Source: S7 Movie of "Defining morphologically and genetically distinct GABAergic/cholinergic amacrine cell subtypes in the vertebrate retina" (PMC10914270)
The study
The authors study amacrine cells of the zebrafish retina that carry both GABAergic and cholinergic markers. They use transgenic lines, gene disruption, cell ablation, calcium imaging and a behaviour test with moving gratings.

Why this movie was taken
It is the untreated control for an ablation experiment. The larva, 7 days post-fertilization, carries sox2:gal4ff driving UAS:nfsB, a nitroreductase that kills the cells expressing it only when metronidazole is added; none was added here. The caption names the fused reporter mNeonGreen, the methods mCherry; the frames are greyscale and no fluorescence is displayed. There is one panel, labelled "control", showing the head with both eyes. The larva was embedded in agarose without anaesthesia, with the agarose around the eyes and rostrum removed. Drifting gratings (full contrast, 0.026 cycle/degree) were projected on a surrounding cylinder, with 5 s of blank before and after; the gratings are not visible in the first and last frames. Recording was at 30 frames/s; playback speed is not stated and no clock is printed. Scale bar 100 µm.

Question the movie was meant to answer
What, if anything, do the eyes of an untreated larva do during the grating stimulus?

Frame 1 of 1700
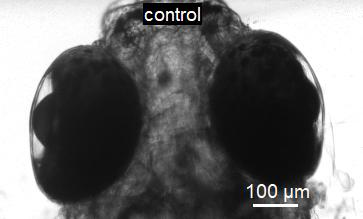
This is the visuomotor system of a 7-day zebrafish larva: two eyes, the brain between them, and the extraocular muscles that turn each eye. Melanin in the pigment epithelium makes each eyecup opaque in transmitted light. The lens bulges through the pupil beneath a thin, clear cornea, and the clear gaps beside it help mark where the eye points.

In zebrafish, image motion passes from photoreceptors through bipolar cells to direction-selective ganglion cells, then through the pretectum to the oculomotor and abducens motor neurons. The resulting optokinetic response is a slow rotation that follows the pattern and steadies the retinal image, interrupted by fast resetting saccades. Amacrine cells releasing both GABA and acetylcholine resemble mammalian starburst cells, whose asymmetric inhibition creates direction selectivity. The experiment asks whether sox2-driven amacrine cells serve this behaviour. Without metronidazole, nitroreductase should spare them, so this larva provides the baseline.

The fish is now in the blank period, with no grating to follow. Both eyes look intact and face sideways, but one lens protrudes more clearly than the other, perhaps because of a slight head roll or unequal resting eye positions. A single frame cannot show whether the eyes are still, and the amacrine cells themselves are not visible.

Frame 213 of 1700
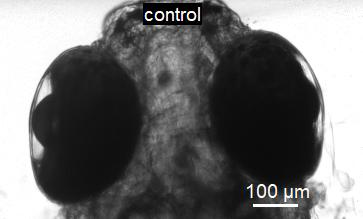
Both eyes hold their position through this interval, with neither slow following nor a lasting fast reset. Each lens and the clear gaps beside it keep the same alignment to the head, within small jitter. The unequal lens protrusion also persists, so it reflects a stable posture, such as head roll or unequal resting eye position, rather than one eye caught mid-movement.

No grating is visible here, so this fits the opening blank. If the movie plays at recording speed, though, about 7 s have passed and the 5 s blank should be over, so the stimulus timing remains uncertain. Without image slip, direction-selective ganglion cells would give the pretectum little drive. The motor neurons probably keep up steady firing that holds opposing extraocular muscles in balance, since in fish a hindbrain integrator maintains eye position between saccades. This stillness gives a baseline for later rotation, though a brief out-and-back movement could have been missed.

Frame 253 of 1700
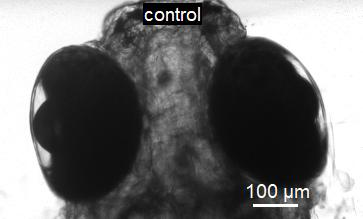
The oculomotor system begins a small slow rotation of both eyes and then makes a fast, conjugate movement the other way. The eyes hold still until about frame 235. Over the next 15 frames (0.5 s if playback is real time) the eye with the more protruding lens turns snoutward by about 2° and its partner turns tailward by about 5°. Within three frames (0.1 s) the first eye then flicks tailward by about 14° and its partner snoutward by about 15°, both passing their opening positions. The brain and snout stay in place, so the eyes turned within the head.

This speed and pairing fit a saccade. In fish, hindbrain burst neurons drive abducens motor neurons to the lateral rectus of one eye, while internuclear neurons recruit oculomotor motor neurons to the medial rectus of the other.

Because an opposite slow rotation comes first, the flick is probably the reset of a short slow phase rather than a spontaneous saccade. In three other larvae filmed for this study, slow rotation also begins between about frames 225 and 250, so the grating probably starts moving around now, later than a 5 s blank predicts at 30 frames/s. The grating itself is unseen.

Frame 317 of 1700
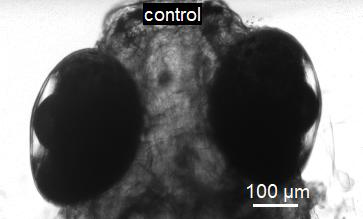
The oculomotor system now makes a slow, conjugate rotation opposite to the preceding saccade. The eye that had turned tailward swings toward the snout by about 16°, while its partner swings tailward by about 22°, over 63 frames (2.1 s if playback is real time). Both move fastest in the first 0.3 s, then settle near 7 and 9°/s, with the head still and no reset.

This looks like the slow phase of an optokinetic response. Direction-selective signals reaching the pretectum would shift drive to the medial rectus of the snout-bound eye and the lateral rectus of the other, reversing the saccade's pairing. The fast start may include some drift from a leaky integrator, but leak cannot explain the whole turn, since the partner passes the position it held in the opening stillness by about 12°. The grating is not visible, so tracking remains an inference.

The partner's lens now protrudes more than at the start, so eye position explains at least part of the earlier asymmetry.

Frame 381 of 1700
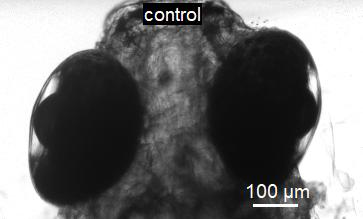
The oculomotor system resets and then resumes slow rotation in the same direction, as expected of optokinetic nystagmus. Within the first 11 frames (under 0.4 s if playback is real time), the eye that had drifted tailward jumps snoutward by about 15° and its partner turns tailward. Both then reverse: the first eye rotates tailward by about 20° over some 50 frames, and its partner drifts snoutward over a visibly smaller range. The head stays still.

The fast phase has the same direction as the first saccade. In fish, hindbrain burst neurons generate such resets, returning the eyes so tracking can continue; pretectal motion signals probably drive the slow phase.

The repeated sawtooth strengthens the case for tracking a moving pattern. Leaky drift fits poorly, since the tailward-turning eye passes its previous end position without clearly slowing. The drifting grating itself remains unseen, and the contribution of the sox2-driven amacrine cells is untested in this control.

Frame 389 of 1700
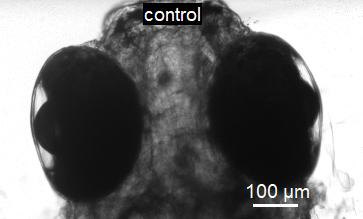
The oculomotor system fires another fast reset, ending the slow phase that was carrying one eye snoutward and its partner tailward. The snoutward-turned eye swings back toward the tail while its partner swings toward the snout, each by about 20°. More than half of the turn is over within three frames (0.1 s if playback is real time), and the rest follows more slowly over the next few, with the head still.

The direction matches the two earlier fast phases, so the nystagmus keeps a consistent polarity. In fish, a burst-neuron pulse drives the abducens motor neurons of one eye and, through internuclear neurons, the medial rectus of the other, and the integrator then holds the new position. The slower finish probably reflects fading of that pulse and drag from muscle and orbital tissue.

Both eyes move by nearly equal amounts, so the smaller slow drift of one eye in the last interval was probably not a muscle limit. Slow tracking has not visibly resumed yet.

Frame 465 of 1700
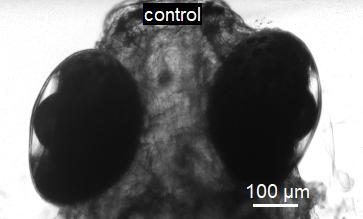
The oculomotor system is tracking again: both eyes make a third full slow, conjugate phase in the same direction as the first two. The eye that had just been reset tailward turns snoutward while its partner turns tailward, each by about 20° over 76 frames (2.5 s if playback is real time). The head stays still, and no reset interrupts the turn.

The two eyes start differently. The snoutward-turning eye moves about 7° in the first 12 frames (0.4 s), then continues near 6°/s, whereas its partner barely moves at first and then turns tailward at about 9°/s. A leaky integrator would produce the fastest drift first, which could contribute to the first eye's start but not to its partner's later turn, so continued motion drive from the pretectum is the better explanation overall. In zebrafish larvae the eye moving tail-to-snout has been reported to track faster (PMC6910917). Here, after the start, the tailward-moving eye is the faster one, so that asymmetry is not evident.

The near-equal excursions suggest that the earlier smaller drift of one eye was not a fixed coupling deficit. The grating remains unseen.

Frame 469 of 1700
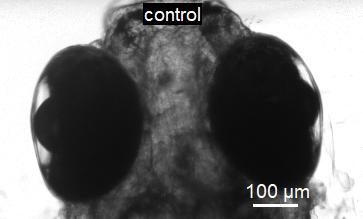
The oculomotor system ends its third full slow phase with another fast conjugate reset, the fourth fast phase in the same direction. The tailward-turned eye flips toward the snout by about 22° while its partner swings tailward by about 13°. Nearly all of the turn is done within three frames (0.1 s if playback is real time), so the first eye moves at roughly 200°/s, against about 9°/s during the preceding tracking. The brain between the eyes keeps its place.

The fast phases recur about every 65-85 frames and always oppose the slow drift. Spontaneous saccades in larval zebrafish mostly alternate direction (PMC8260785), so this repetition favours resets set by steady one-way image motion. The hindbrain burst neurons probably fire as eye eccentricity builds up.

The two eyes need not turn equally in a conjugate saccade of a larval zebrafish (PMC7618497). The first eye also had further to return, since it ended the slow phase farther from the opening position it held before tracking began.

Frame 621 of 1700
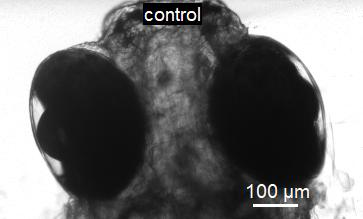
The oculomotor system first tracks in its earlier direction, then reverses its slow rotation. The eye just reset tailward turns snoutward by about 13° while its partner turns tailward by about 20°. Neither eye makes a lasting pause: both turn round near frame 538. Over the next 84 frames (2.8 s if playback is real time) the pair rotates the other way, the first eye tailward by about 30° and its partner snoutward by about 27°, passing their last reset positions. The head holds still.

The turn advances smoothly at about 10-11°/s with no fast step, so it is a slow phase of opposite sign.

The simplest explanation is that the grating changed direction. Ganglion cells preferring the opposite motion would then drive the pretectum, shifting tonic drive to the lateral rectus of the first eye and the medial rectus of its partner. Relaxation toward rest fits less well, since the eyes continue well past centre without slowing. Three other larvae filmed for this study also reverse their slow phase here, between about frames 520 and 560. That coincidence points to a shared stimulus program rather than a choice made by this larva, although the grating is still unseen.

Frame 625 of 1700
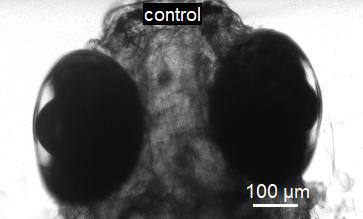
The oculomotor system makes a fast, conjugate reset of opposite polarity to the four earlier fast phases. The tailward-turned eye swings snoutward by about 20° while its partner turns tailward by about 15-20°. The first eye completes most or all of its turn within three frames (0.1 s if playback is real time, or roughly 200°/s), and the brain between the eyes stays put.

This supports the previous reading of a reversed slow phase: the reset undoes that drift and returns both eyes to nearly straight sideways. In fish, burst neurons on each side of the hindbrain drive saccades toward their own side. The opposite pool from before is therefore probably firing now, recruiting the partner's lateral rectus and the first eye's medial rectus.

With both slow and fast phases inverted, a grating that reversed direction is the most likely cause. A spontaneous centring saccade could look the same, so renewed slow drift in the new direction would be the better test.

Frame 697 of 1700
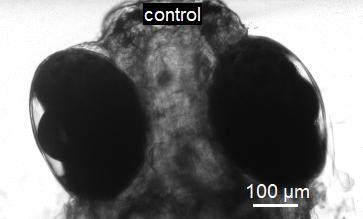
The oculomotor system resumes slow conjugate rotation in the reversed direction, which is the test the last note asked for. After the reset the first eye finishes its snoutward turn and then moves little for about 15 frames, while its partner starts snoutward almost at once. By the end the first eye has turned tailward by about 24° and its partner snoutward by about 19°. From about frame 649 the first eye advances at about 12-13°/s, with the head still and no fast reset.

The steady pace, away from nearly straight sideways, argues against passive recentring and makes a lone spontaneous centring saccade less likely. Reversed image motion is now the best explanation, though the grating remains unseen. The pretectum would be steadily raising drive to the first eye's lateral rectus and the partner's medial rectus.

The tailward-moving eye is again the faster of the two, although it is now the other eye. The difference therefore follows the direction of movement, not one weak eye, and it runs opposite to the tail-to-snout advantage reported in younger larvae (PMC6910917).

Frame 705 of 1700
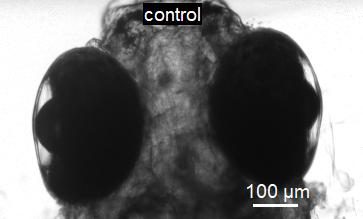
The oculomotor system ends the reversed slow phase with a second fast reset of the new polarity, completing a full inverted cycle of nystagmus. The eyes barely shift for the first three frames. The tailward-turned eye then swings snoutward and its partner tailward, each by about 20°, within two frames (about 70 ms if playback is real time, so roughly 300°/s) while the head stays still.

This reset comes about 75-80 frames after the last and again returns both eyes to nearly straight sideways. Two successive fast phases in one direction, separated by steady opposite drift, argue against isolated spontaneous saccades and favour sustained image motion opposite to the first series, though the grating remains unseen.

The eyes then hold almost still for three frames, without the slower finish seen around frame 389. The hindbrain burst and the tonic drive that follows were probably well matched here, so the muscles stopped the eyes without noticeable drift.

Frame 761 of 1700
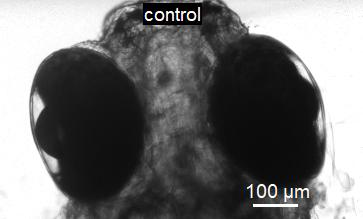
The oculomotor system begins a third slow phase in the reversed direction. The eye just reset snoutward turns tailward by about 16°, while its partner turns snoutward by about 14° over 56 frames (1.9 s if playback is real time). The head stays still and no fast reset interrupts the turn.

The eyes again start unequally. The partner moves snoutward almost at once, near 10°/s, and slows toward the end. The tailward-turning eye holds for about 13 frames (0.4 s) and then turns at 11°/s without slowing. A leaky integrator would give the fastest drift first, so this eye's course favours sustained motion drive from the pretectum, though the grating is unseen. The delay is seen in the eye just reset snoutward, as it was in the other eye after the reset near 389. A loss of the motion signal common to both eyes therefore explains it poorly. Perhaps a mismatch between burst and tonic drive leaves a small drift that opposes tracking in that eye and adds to it in the partner.

The tailward-turning eyecup swings with its lens and uncovers tissue on its snout side. The extraocular muscles are therefore rotating the whole globe, rather than the lens shifting within it, as in fish accommodation.

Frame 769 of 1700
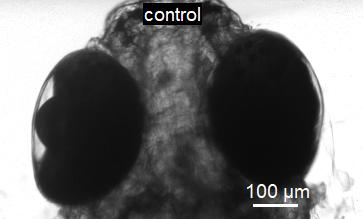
The oculomotor system ends the third reversed slow phase with another fast reset, this time with a brief movement of the whole head. The tailward-turned eye creeps on by about 1°, then swings snoutward by about 24° while its partner turns tailward by about 12°, with most of the first eye's turn done within three frames (0.1 s if playback is real time). Polarity matches the two previous resets, now about 60 rather than 75-80 frames apart, so one-way image motion remains the best explanation, though the grating is unseen.

Midway through, brain, snout and eyes blur and shift by about 10 µm while debris beside the fish stays sharp; the head then nearly returns. The partner's lens is briefly hidden behind the eyecup margin, so the head probably also rolled, or that eye tilted. The larva itself therefore moved, unlike in earlier resets, probably through a trunk or tail muscle twitch outside the view. In larval zebrafish, conjugate saccades become more frequent with turns of the body to the same side (PMC7618497), but one coincidence cannot show that link. The lens rotates relative to its own head, so the twitch does not account for the reset.

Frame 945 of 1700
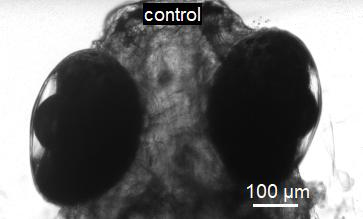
The oculomotor system finishes its reversed tracking, then slowly rotates in the original direction. Until about frame 847 the first eye turns tailward by about 24°, near 10°/s, while its partner turns snoutward by about 12°, mostly in the first half. Both then turn round with no lasting pause and rotate the other way by about 26-28° over some 95 frames (3.2 s if playback is real time). The partner reaches its extreme near frame 930 and eases back slightly. The rotation is smooth throughout, with no fast step.

The last reversal came about 310 frames earlier. Such spacing suggests a grating that alternates direction about every 10 s, though none is seen; pretectal drive would then shift back to the opposing muscle pair. Three other larvae filmed for this study also reverse at about frames 845-855, which supports a shared stimulus. Spontaneous recentring fits poorly, because the eyes pass well beyond straight sideways.

The partner's lens, hidden at 769, shows at a similar horizontal angle near 886. Vertical eye tilt or head roll therefore probably also affects lens protrusion.

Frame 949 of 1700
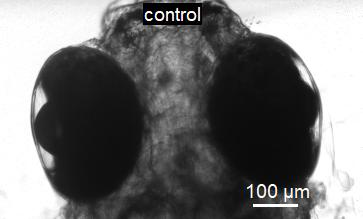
The oculomotor system fires a fast conjugate reset with the polarity of the first four, the first such reset since frame 469. The snoutward-turned eye swings tailward while its partner swings snoutward, each by about 15-20°. The partner completes most of its turn within three frames (0.1 s if playback is real time, or roughly 150-200°/s), against about 8°/s during the slow rotation before it. The brain stays put.

This supports reading that rotation as optokinetic tracking: its direction reversed first, and the reset direction has now reversed with it. Burst neurons on the side of the tailward-turning eye are probably active again, driving its lateral rectus and, through internuclear neurons, the partner's medial rectus.

The eyes cross straight sideways and end slightly beyond it, leaving range for more tracking. A grating that has returned to its original direction explains this best, though none is visible. A lone spontaneous saccade remains possible until slow rotation resumes.

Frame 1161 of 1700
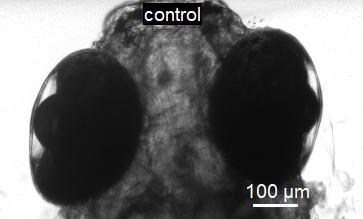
The oculomotor system resumes slow tracking after the reset, then nearly stops. The eye just reset tailward turns snoutward while its partner turns tailward, each by about 20° and mostly by frame 1025 (2.5 s if playback is real time), with the head still. This renewed drift supports reading the fast movement at 949 as a nystagmus reset rather than a lone spontaneous saccade.

From about frame 1045 to the end of the interval the first eye stays nearly fixed, while its partner eases back by about 6°, fastest at first. No reset occurs.

The muscle drive to the partner seems to relax while the hindbrain integrator holds the first eye. Loss of image motion could cause this, but reduced responsiveness is more likely. Another control larva and a sox2-ablated larva filmed in this study keep making resets in this direction until about frames 1063 and 1120, and slow rotation until about 1150-1185, so the grating was probably still moving. The stall therefore does not argue against alternation about every 10 s. In zebrafish larvae, slow-phase speed falls during sustained stimulation (PMC6910917), but whether that happens over such short bouts is unclear. The grating is unseen.

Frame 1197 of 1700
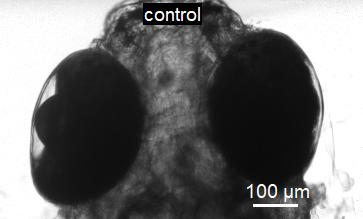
The oculomotor system resumes tracking in the reversed direction, then makes a reset that coincides with a strong head movement. From the start of the interval to frame 1192 (1 s if playback is real time) the first eye turns tailward by about 11° and its partner snoutward by about 7°, at 11 and 8°/s, close to the earlier reversed slow phases. By the final frame the first eye has then swung snoutward by about 11°, back to where the slow phase began. Its partner turns tailward by only about 2°, as far as its angle can be judged. The polarity matches the resets at 625, 705 and 769.

This reversal comes about 310 frames after the last, and near the turning point of other larvae filmed in this study, so a grating that changed direction again is the best explanation. The stalled larva responds at once, so its visuomotor pathway was still able to respond to motion.

During the reset the whole head blurs and is displaced by some 20-30 µm, then returns almost to place. This is larger than the twitch at 769, and probably reflects a trunk or tail movement outside the view. The partner's lens almost disappears behind the eyecup margin, so the head probably rolled as well, or that eye tilted. Two of the resets of this polarity now coincide with a head movement.

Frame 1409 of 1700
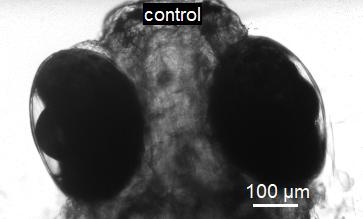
The oculomotor system continues slow tracking in the reversed direction, then lets both eyes slip back a little. Straight after the reset the first eye turns tailward by about 31° by frame 1294 (3.2 s if playback is real time, near 10°/s), and its partner turns snoutward by about 17°, slowing before it stops near 1320. The turn is smooth and the brain stays in place, so it is a slow phase rather than a saccade. The partner's hidden lens reappears early on, as the head settles.

Both eyes go far past straight sideways, so leaky recentring cannot explain the turn. Image motion probably keeps pretectal drive on the first eye's lateral rectus and the partner's medial rectus.

No reset follows, although this is the largest tailward excursion yet reached without one. From its peak to the end of the interval the first eye slips snoutward by about 5°, fastest at first, while its partner slips by only 1-2°. Decaying integrator drive would give this pattern, with weak remaining motion drive holding the partner. Two other larvae filmed for this study still make resets in this direction during or after this period, so the grating was probably moving and this larva's response had faded.

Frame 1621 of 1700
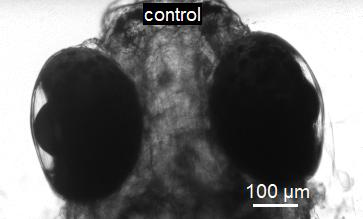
The oculomotor system lets both eyes drift back toward straight sideways, each with its own time course, and makes no reset. The first eye drifts snoutward throughout, by about 8° in total, at about 0.6°/s at first and 1-1.5°/s later. Its partner nearly holds until about frame 1465, then turns tailward by about 6° over some 90 frames (3 s if playback is real time), slowing to a stop. These speeds compare with about 8-11°/s during earlier tracking, and the brain stays in place.

The partner's drift has the shape of passive relaxation. It is fastest first, has a time constant of about 1.6 s, and ends close to the position that eye held before tracking began. In zebrafish larvae in the dark, drift after saccades decays with time constants near 1.8 s snout-to-tail and 3.8 s tail-to-snout (PMC5050213), so the slower drift of the first eye is also in the expected order. Other larvae filmed for this study stop advancing in this direction at about frames 1495-1520.

The likely cause is that the grating stopped near frame 1465-1500, removing the last motion drive that had held the partner off centre; the decaying integrator then let muscle and orbital tissue pull each globe back. The grating is not visible, so its timing is inferred.

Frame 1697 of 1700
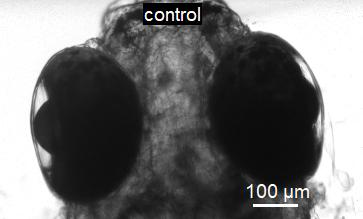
The first eye keeps drifting slowly snoutward, by about another 4° over 76 frames (2.5 s if playback is real time), at the same 1.4°/s as before. Its partner is now still, and no reset occurs. The partner has settled within 1° of the position it held before tracking began, whereas the first eye remains about 10° tailward of its own and has not settled. The two eyes are no longer moving together, which fits independent decay of each eye's integrator drive and muscle tension better than a weak motion signal, which would turn both.

Across the movie, this untreated larva made repeated slow conjugate rotations with opposing fast resets, in both polarities, then a long relaxation. Reversals of slow rotation near frames 538, 847 and 1160 coincide closely with those of other larvae filmed in this study. That is strong evidence of optokinetic nystagmus and of working pathways from retina to eye muscles, although the grating was never visible. Whether the sox2-driven amacrine cells are needed can be judged only by comparing groups of control and ablated larvae.

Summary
In zebrafish, direction-selective retinal signals reach the pretectum, which drives the eye-muscle motor neurons to follow image motion; hindbrain burst neurons reset the eyes and an integrator holds them between movements. This larva's output fits that circuit, although no neuron was seen. Times assume real-time playback. The eyes held still until about frame 235 (7.8 s), then began a slow rotation that the first fast reset ended by 253. Until about 18 s they alternated slow turns of about 11-22° with fast resets that always opposed them (253, 319, 385, 469). The slow direction reversed at about 538 (18 s), with inverted resets at 625, 703 and 766 (21-26 s), and reversed again at about 847 (28 s), with a reset of the original polarity at 949. Tracking faded from about 34 s. At about 1160 (39 s) a third reversal began, with a reset and strong head movement at 1195 and then a slow turn of up to 31° that ended near 1294-1320. No reset followed. One eye then drifted back slowly from about 43 s to the end, while its partner held until about 1465 (49 s), relaxed within about 3 s and settled.

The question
The untreated larva's eyes rotate slowly together and flick back repeatedly, in both polarities, as in optokinetic nystagmus. The movie answers clearly what the eyes do: it shows nine fast resets, each preceded by a slow rotation the other way. It answers only partly whether the grating causes this, since no grating or stimulus clock is visible. The study's three other eye-movement movies (one control and two with amacrine cells ablated) strengthen the link: their slow rotations start at about frames 225-250 and change direction near 520-560 and 850 and again around 1130-1190, as here. Independent fish would not share such timing by chance, so a grating reversing about every 310 frames is the best explanation. The stillness at each end lasts about 235 frames, longer than 5 s at 30 frames/s, so absolute times are uncertain. The stalls show that tracking was not continuous. The one sox2-ablated larva shown also makes clear nystagmus, so one fish of each kind cannot show what these amacrine cells contribute; that needs measured gain across groups.

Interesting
1. Tracking weakens within later stimulus bouts: the eyes stall from about 1045 to 1160, and no reset follows the largest turn, which ends near 1294. Other larvae kept tracking in both periods, so a stopped grating is unlikely, and the quick restart at 1160 argues against a failed pathway. Adaptation or falling arousal may be responsible. Confidence is moderate for the fading and low for its cause. Repeated trials with pretectal calcium and eye position recorded together would separate these.

2. The resets at 766 and 1195 coincide with brief movements of the whole head, larger in the second, and both hide one lens for a moment. Both belong to the reversed polarity. In larval zebrafish, saccades go with body turns to the same side more often (PMC7618497), so shared commands are possible. The movements are clear, but two of nine resets are too few to show a link. Filming tail and eyes together across many saccades would test for coupling above chance.

3. The two eyes share direction but not speed. In most slow phases the tailward-moving eye is the faster, about 9-12 against 5-8°/s, whichever eye that is, although larvae have been reported to track faster in the tail-to-snout eye (PMC6910917). An eye reset snoutward also tends to pause before following, while its partner starts at once. The difference is fairly clear here, but its cause is a guess: unequal muscle drive or drift after each reset. Testing each eye alone would separate visual from motor causes.

